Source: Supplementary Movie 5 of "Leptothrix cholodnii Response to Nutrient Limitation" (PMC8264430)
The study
Leptothrix cholodnii SP-6 is a filamentous bacterium whose dividing cells form chains wrapped in a self-secreted sheath. The authors grow it in a microfluidic device, abruptly remove one nutrient at a time from a defined medium (MSVP), and film cell chains.

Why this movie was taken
It is the carbon-limitation case in the nutrient series. Cells were pre-grown for 2 days in full MSVP, then fed MSVP-C, made without sodium pyruvate, the carbon source (traces of carbon in the vitamin stock and the HEPES buffer remain). Single panel, greyscale, no fluorescent marker mentioned for this movie. The square outline is the wall of a growth chamber, 100 µm × 100 µm and about 1.3 µm high, which keeps cells in one plane; about 1 to 10 cells were seeded per chamber. The printed clock runs from 00:00 to 32:35, read as hours:minutes (about 5 min per frame from the frame count). The scale bar length is not stated; by chamber width it is about 10 µm. Filmed at 25°C.

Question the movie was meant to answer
How do the cells and cell chains grow and arrange themselves over time without the main carbon source?

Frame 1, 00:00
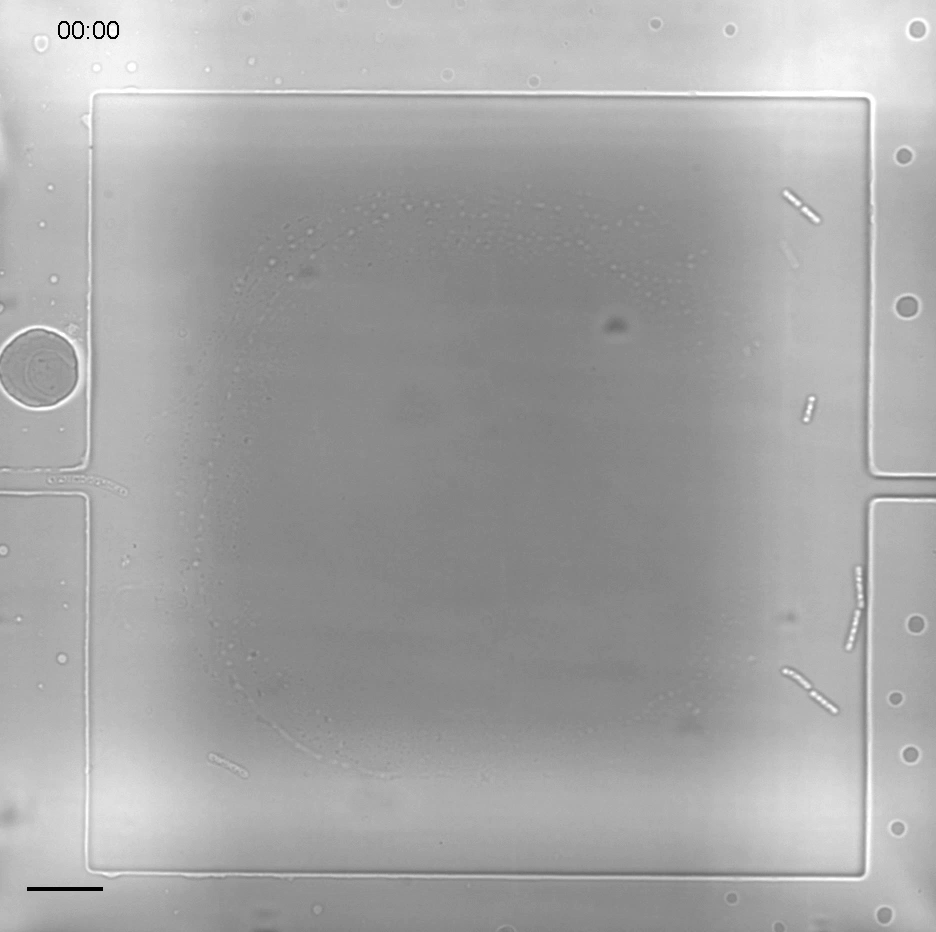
Leptothrix cholodnii grows by elongating and dividing rods whose daughters stay end to end. In other work, the cells secrete nanofibrils that weave into a sheath holding the chain together, so both growth and sheath-building consume carbon. Here pyruvate, the main carbon and energy source, has been withdrawn, leaving traces from the vitamin stock and possibly the buffer. The experiment asks whether the cells can keep lengthening and dividing on those traces and internal reserves, and whether the chains hold together, separate or stall.

At the start the population is sparse and the chains are very short: roughly half a dozen cells, pairs or short chains, about 3 to 10 µm long, lie mostly near the walls, with one at the mouth of the left channel. Several pairs on the right show a clear gap or kink between two rods, consistent with recently divided cells still linked. Nearly every cell contains a row of round inclusions, which are probably polyhydroxybutyrate granules, a carbon store known in Leptothrix, laid down while pyruvate was plentiful; without a stain, polyphosphate remains possible. If they are polyhydroxybutyrate, these cells enter limitation with fuel in hand. No sheath is resolved, but a thin one could escape this contrast. One frame cannot show whether they are still growing.

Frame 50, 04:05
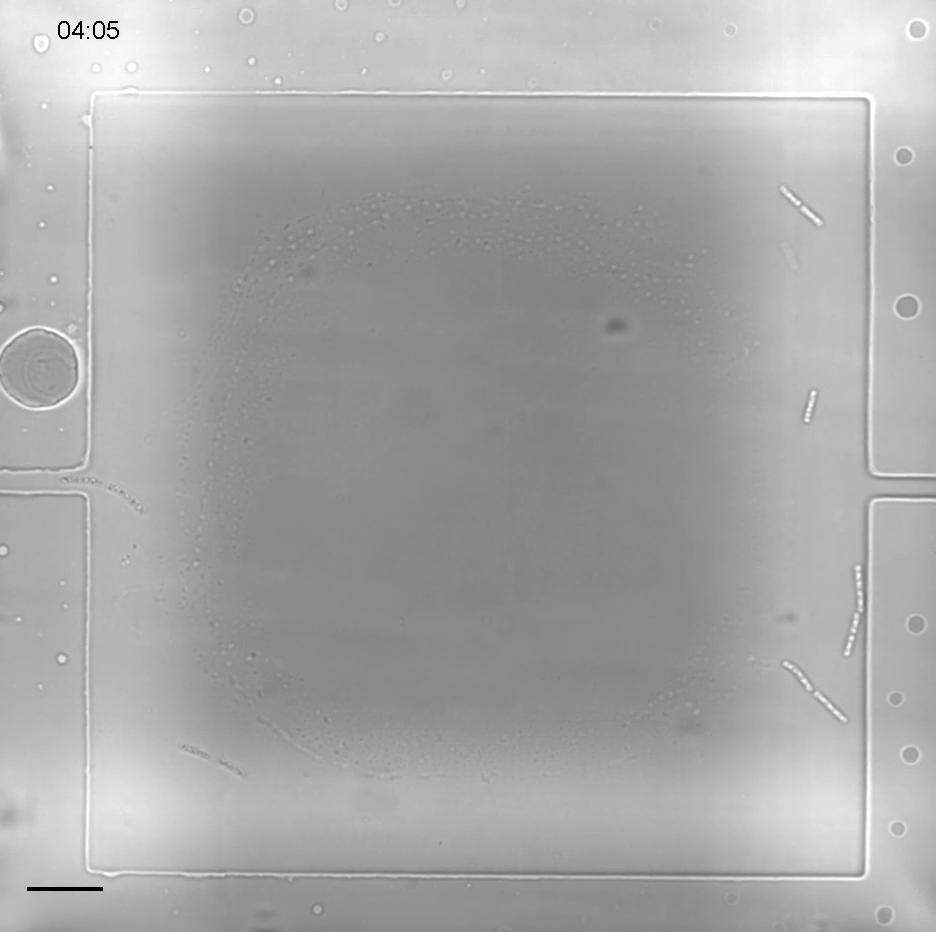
The cells keep growing without pyruvate, but unevenly. On the right, the single cell and most pairs lengthen by roughly 20 to 30% in four hours, and the pair against the wall by only about 10%. The lower-left cell or short chain grows much more, from about 5 to 9 µm, and by about two hours a gap separates it into two segments. They stay nearly in line, so division probably continues with the daughters still linked, although no connecting sheath is resolved.

The chain at the left channel also lengthens modestly and slides further into the chamber, probably by flow or pushing; its middle now shows a gap too.

This extension probably draws on trace carbon and stored polymer, which would supply both energy and building blocks. Inclusions remain obvious in the right-hand cells, so any reserve is not visibly exhausted. The uneven growth could reflect different reserves, cell-cycle stages or local nutrient supply. The left-hand cells' altered contrast may be focus rather than granule loss.

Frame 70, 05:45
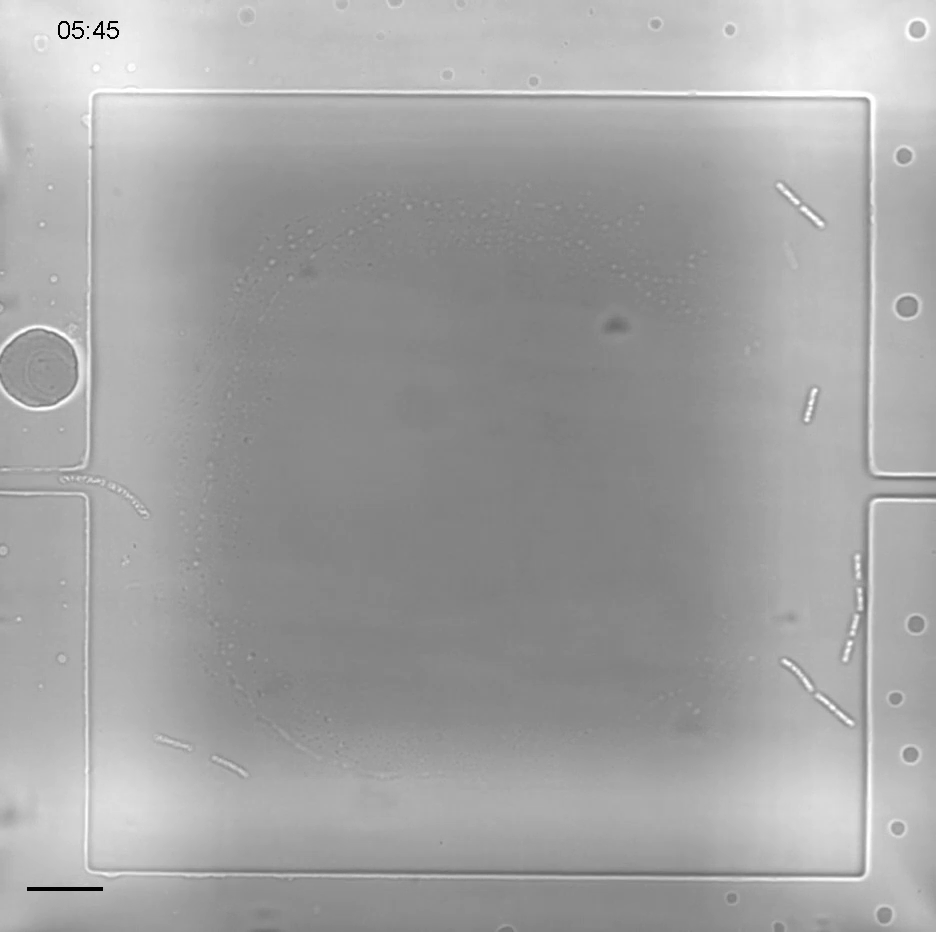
Growth and division continue nearly six hours after pyruvate withdrawal, with no sign of slowing. The pair against the right wall, earlier the slowest, lengthens from about 11.5 to nearly 14 µm, and a gap now splits each rod, making four short segments. These cells are probably dividing at similar times because they are recent sisters. The other right-hand pairs lengthen by roughly 10 to 15%, and the single cell by about 10%, still without a visible gap.

At lower left, both segments elongate while the gap between them widens from about 1 to 3 µm, mostly after 05:10. The outer cell slides away yet stays nearly in line, so the daughters are no longer in contact. An unseen sheath or fibrils may still guide them, but drift of detached cells is also possible.

Inclusions remain visible on the right, consistent with stored polymer, besides trace carbon, supporting this growth. The left-hand contrast flips back and forth with focus, yet the channel chain keeps the same narrow mid-gap in both states, so that gap is probably a real junction between daughters.

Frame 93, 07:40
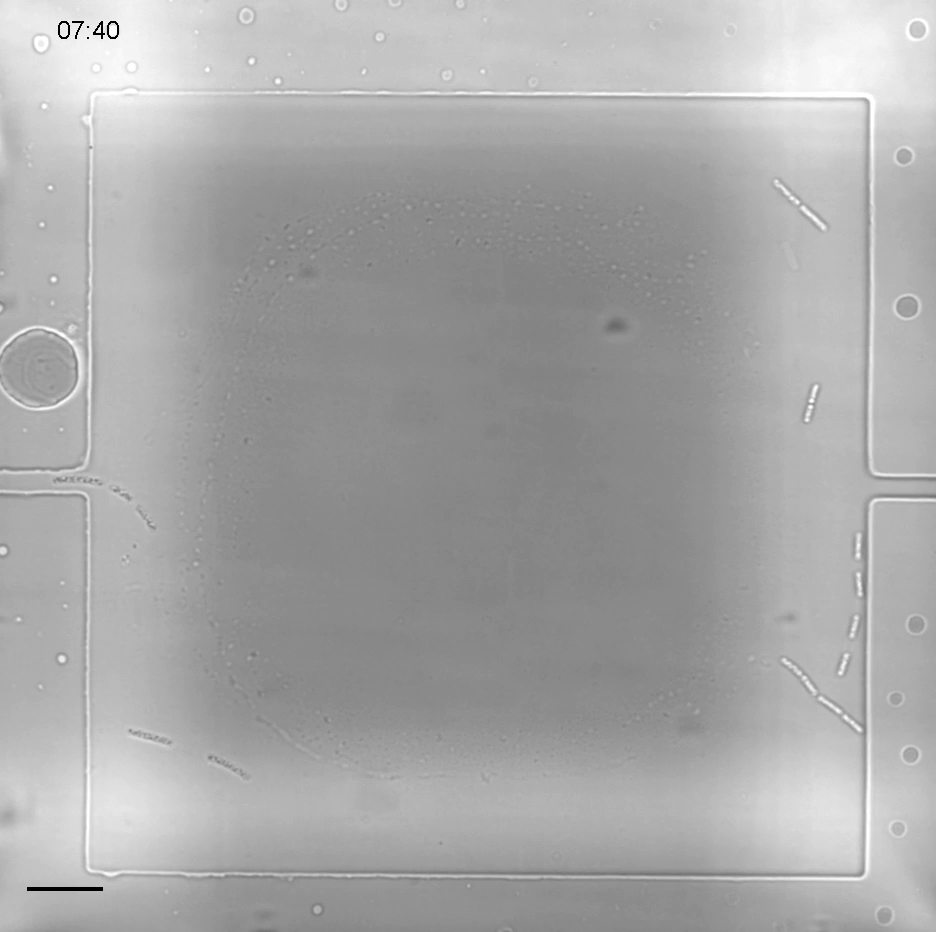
The cells still grow and divide, but their siblings are losing contact. In the four-segment chain on the right wall, overall extent rises from about 14 to 18 µm while each segment stays near 3 µm, so most of this increase is separation, with the three gaps now roughly 1.5 to 2.5 µm. The cells remain in file, so sheath or fibrils may guide them, although the wall and confinement could do the same. Pale, granule-free poles could make the gaps look wider than they are.

Elsewhere biomass does increase: the other right-hand pairs lengthen by roughly 15%, the lower rod of the lower-right pair gains a mid-gap, and the single right-hand cell narrows to a break at its middle by about 07:25, so both have probably divided with the daughters still touching. Both lower-left cells extend by about 15% as they drift to 5 µm apart, and from about 06:25 a faint line lies in the space between them, perhaps sheath left behind as they part.

The channel chain gains a second gap by about 07:20, another probable division. Inclusions persist on the right, so stored reserves may still contribute.

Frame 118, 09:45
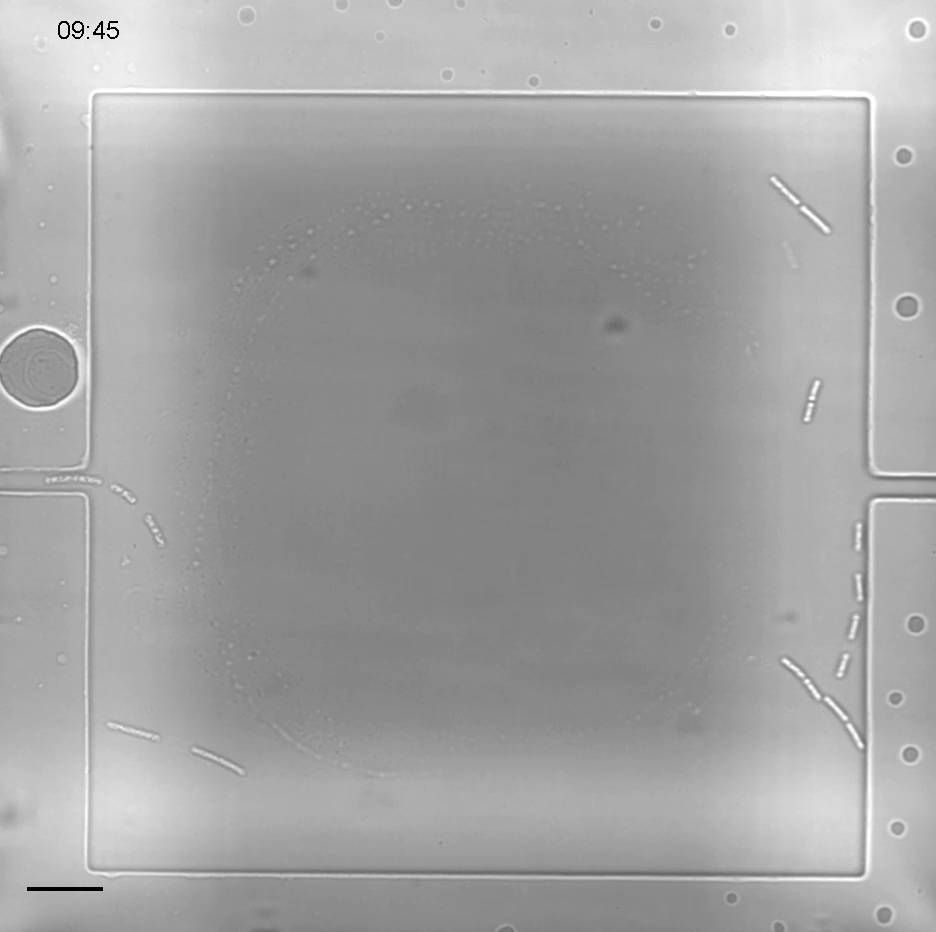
Growth continues nearly ten hours after pyruvate withdrawal, slowly and still unevenly. The right-hand cells away from the wall lengthen by about 8 to 14%, and both lower-left cells by roughly 20%, to about 7 µm. In the lower-right chain the upper rod now shows a clear mid-gap as well, making four linked segments, so division there is probably nearly in step between sisters. The single cell above the right channel keeps a narrow gap between two equal halves, which remain close together.

Separation has become selective. Along the right wall only the uppermost gap widens, from about 2 to 3 µm, while the other two barely change. The channel chain shows three distinct segments, and the gap nearest its free tip opens to about 2.5 µm.

The lower-left pair shifts outward together, its gap now slightly narrower at just under 5 µm, and faint lines about a cell's width apart bridge it. These are probably the two edges of a sheath emptied where the cells slid apart, which favours tethered cells over detached drift. Inclusions persist, so stored carbon probably still supplements the traces in the medium.

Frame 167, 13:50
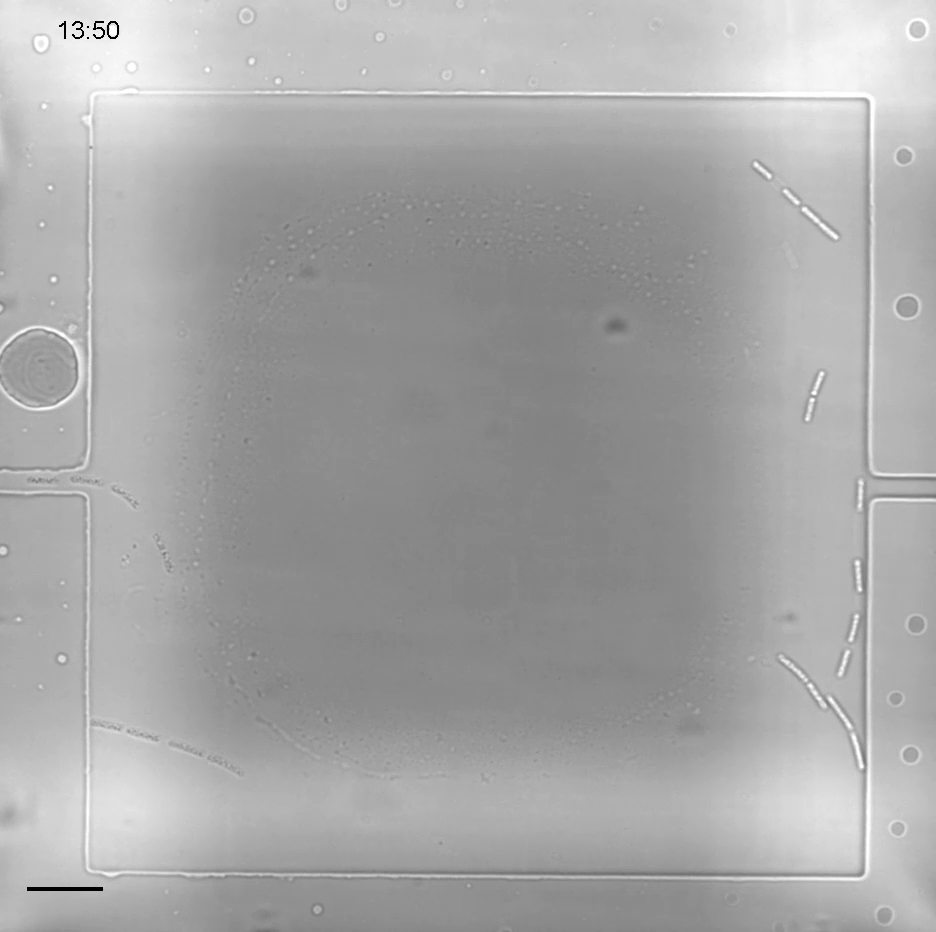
The cells keep growing nearly 14 hours into pyruvate withdrawal, most lineages adding about 15 to 35%, so trace carbon and probably stored polymer still support a slow doubling, roughly every 10 to 20 hours. New gaps indicate divisions in both lower-left cells, the channel segment and the upper rod of the upper-right pair, whose daughters move about 2 µm apart between 12:30 and 13:10.

At lower left, one end of the row reaches the wall, and the free end first draws back about 2 µm, by roughly 11:35. Two faint parallel lines remain where its tip had lain, most simply the open end of a sheath it had just vacated. By 13:50 the tip has returned to its former place, and the cells' growth has cut the central gap from nearly 5 to about 1.5 µm, so they appear to slide and extend within a sheath that stays in place.

Other links are looser. The uppermost right-wall cell moves to the channel mouth, its gap roughly doubling to more than 6 µm, probably helped by flow. The lower-right halves bend and their facing tips begin to overlap, suggesting that growth against the wall pushes them past each other and that no tight sheath spans that joint.

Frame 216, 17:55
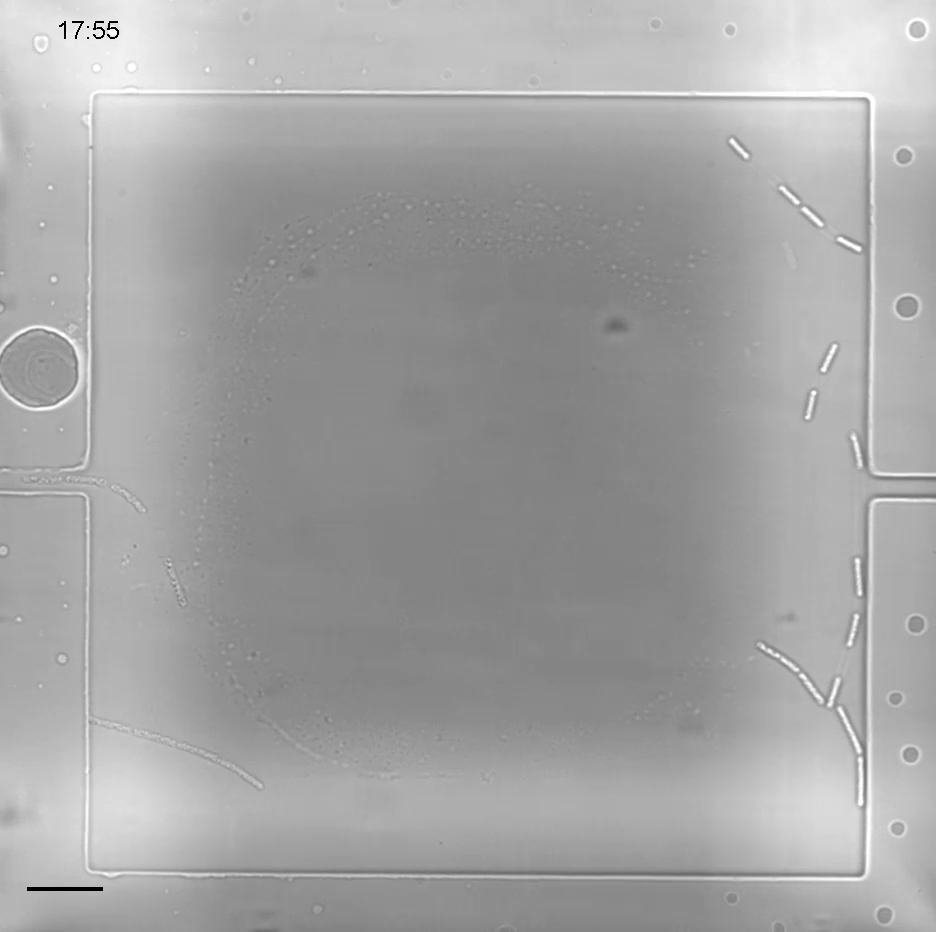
The cells are still growing and dividing at about 18 hours, most right-hand lineages adding 12 to 20% and the lower-right chain nearly 30%, so growth has not stalled on trace carbon and probable reserves. The lower rod of the upper-right chain divides in this interval.

Its daughters, together with the long-divided halves of the cell above the right channel, come 2.5 to 3 µm apart almost at once, mostly between 15:45 and 16:15. In the same half hour the lowest right-wall cell slides about 3 µm away, its tip coming to lie between the two lower-right halves. Each cell moves along its own axis, in different directions, so one uniform flow cannot explain it. A shared disturbance may have slid cells whose links were already weak.

The emptied stretches are not bare. Pairs of faint parallel lines, about a cell's width apart, span the wide gaps in the upper-right and right-wall chains. They are most simply the edges of sheath, now partly empty, so the daughters have lost contact with each other but not their common tube. The cell at the right channel instead drifts steadily past the mouth.

The lower-left chain behaves differently, closing its central gap and bending as it grows to 24 µm. Right-hand inclusions look less distinct, perhaps from granule use, but focus could do the same.

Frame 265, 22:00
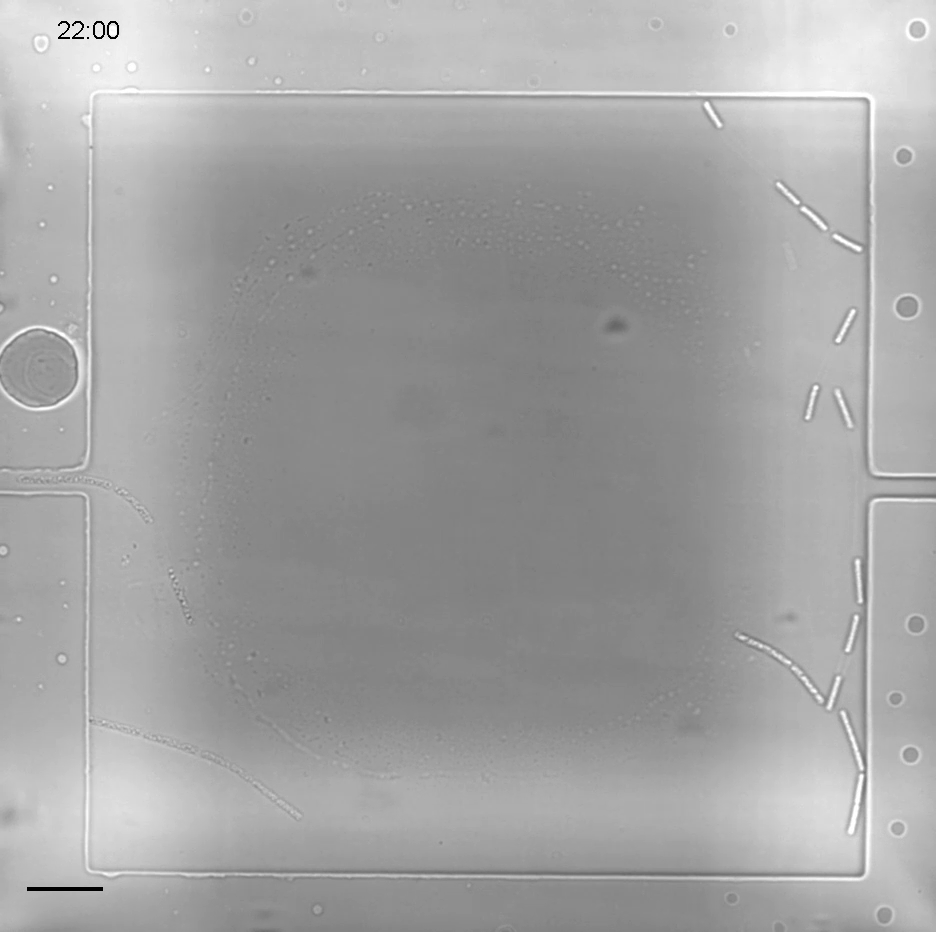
The cells keep elongating 22 hours into pyruvate withdrawal: most add about 12 to 28%, with no slowing on the right, so trace carbon and probably stored polymer still pay for new biomass. I see no clear new daughter separations on the right; existing cells simply lengthen.

Growth now fills spaces. The upper two gaps in the right-wall row shrink by about a quarter to a third, and one near the wall in the upper-right chain halves to about 1.3 µm. The channel chain's inner gap stays narrow, near 1 µm, without clearly closing. Separated sisters can thus regrow toward each other in file, as a shared sheath that stays in place would allow.

End cells with free space still leave. The upper-right tip cell slides steadily outward along its chain's line to the top wall, its gap widening from about 6 to 10 µm with faint paired sheath lines spanning it, and the stray cell drifts alongside the middle pair; flow probably contributes.

The lower-left chain reaches 30 µm, its free tip advancing from the wall-anchored end. The lowest right-hand cell swings off the wall, probably as growth pushes its neighbour against it.

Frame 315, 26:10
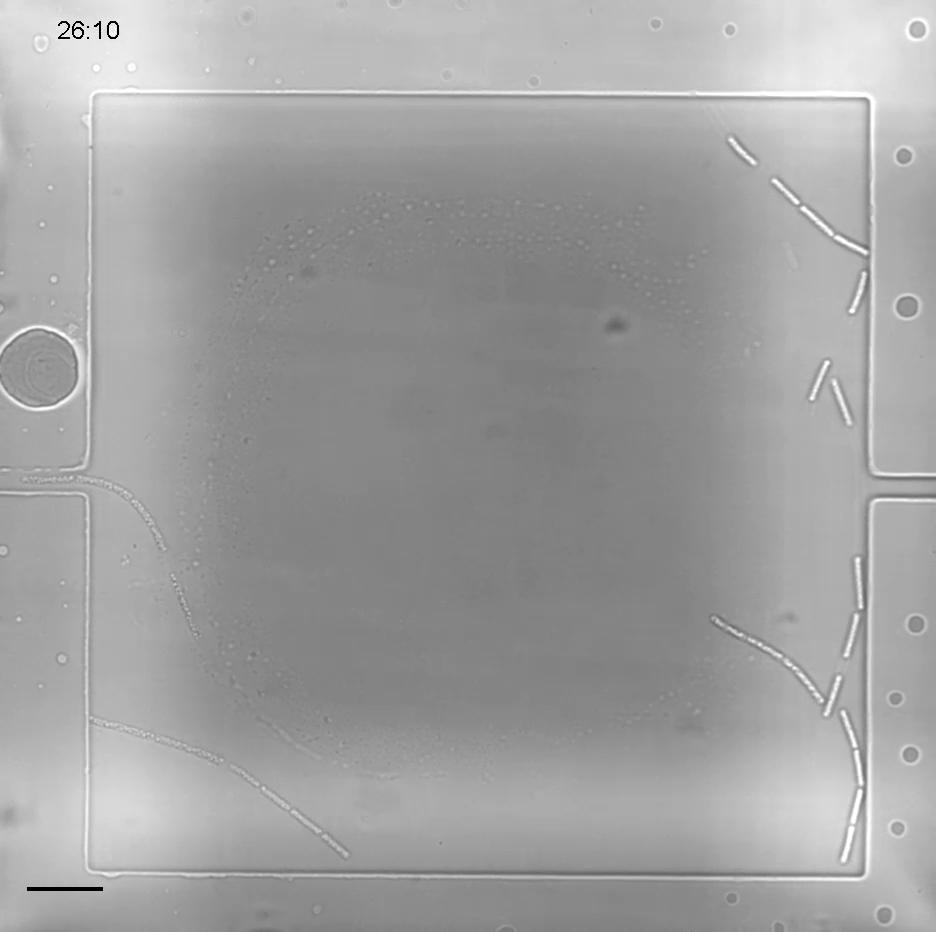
The cells still elongate by about 15 to 26% at 26 hours, so carbon remains sufficient for growth, but separated siblings are now tending to close ranks. The wall-side cells of the upper-right chain grow nearly end to end, and the channel chain's outer gap narrows from about 7 to 4 µm.

The upper-right tip cell reverses its outward slide. From about 22:50 it backs away from the top wall along its former path, cutting its gap from 10 to 3 µm. Two faint parallel lines, a cell's width apart, remain where it lay, so the cell has probably drawn back inside its sheath and left the outer end empty. Over about the first hour the upper cell of the middle pair slides the other way, about 3 µm up its own axis toward that chain, so one uniform flow cannot explain both; a local pressure change or a tether is possible.

Division also continues: both lower-right cells at the wall show new mid-gaps, suggesting near-synchronous division. The lower-left chain reaches about 38 µm, with a central gap and several narrower junctions; sharper focus may be revealing some of these rather than new divisions. Granular contents persist, so reserves do not look exhausted.

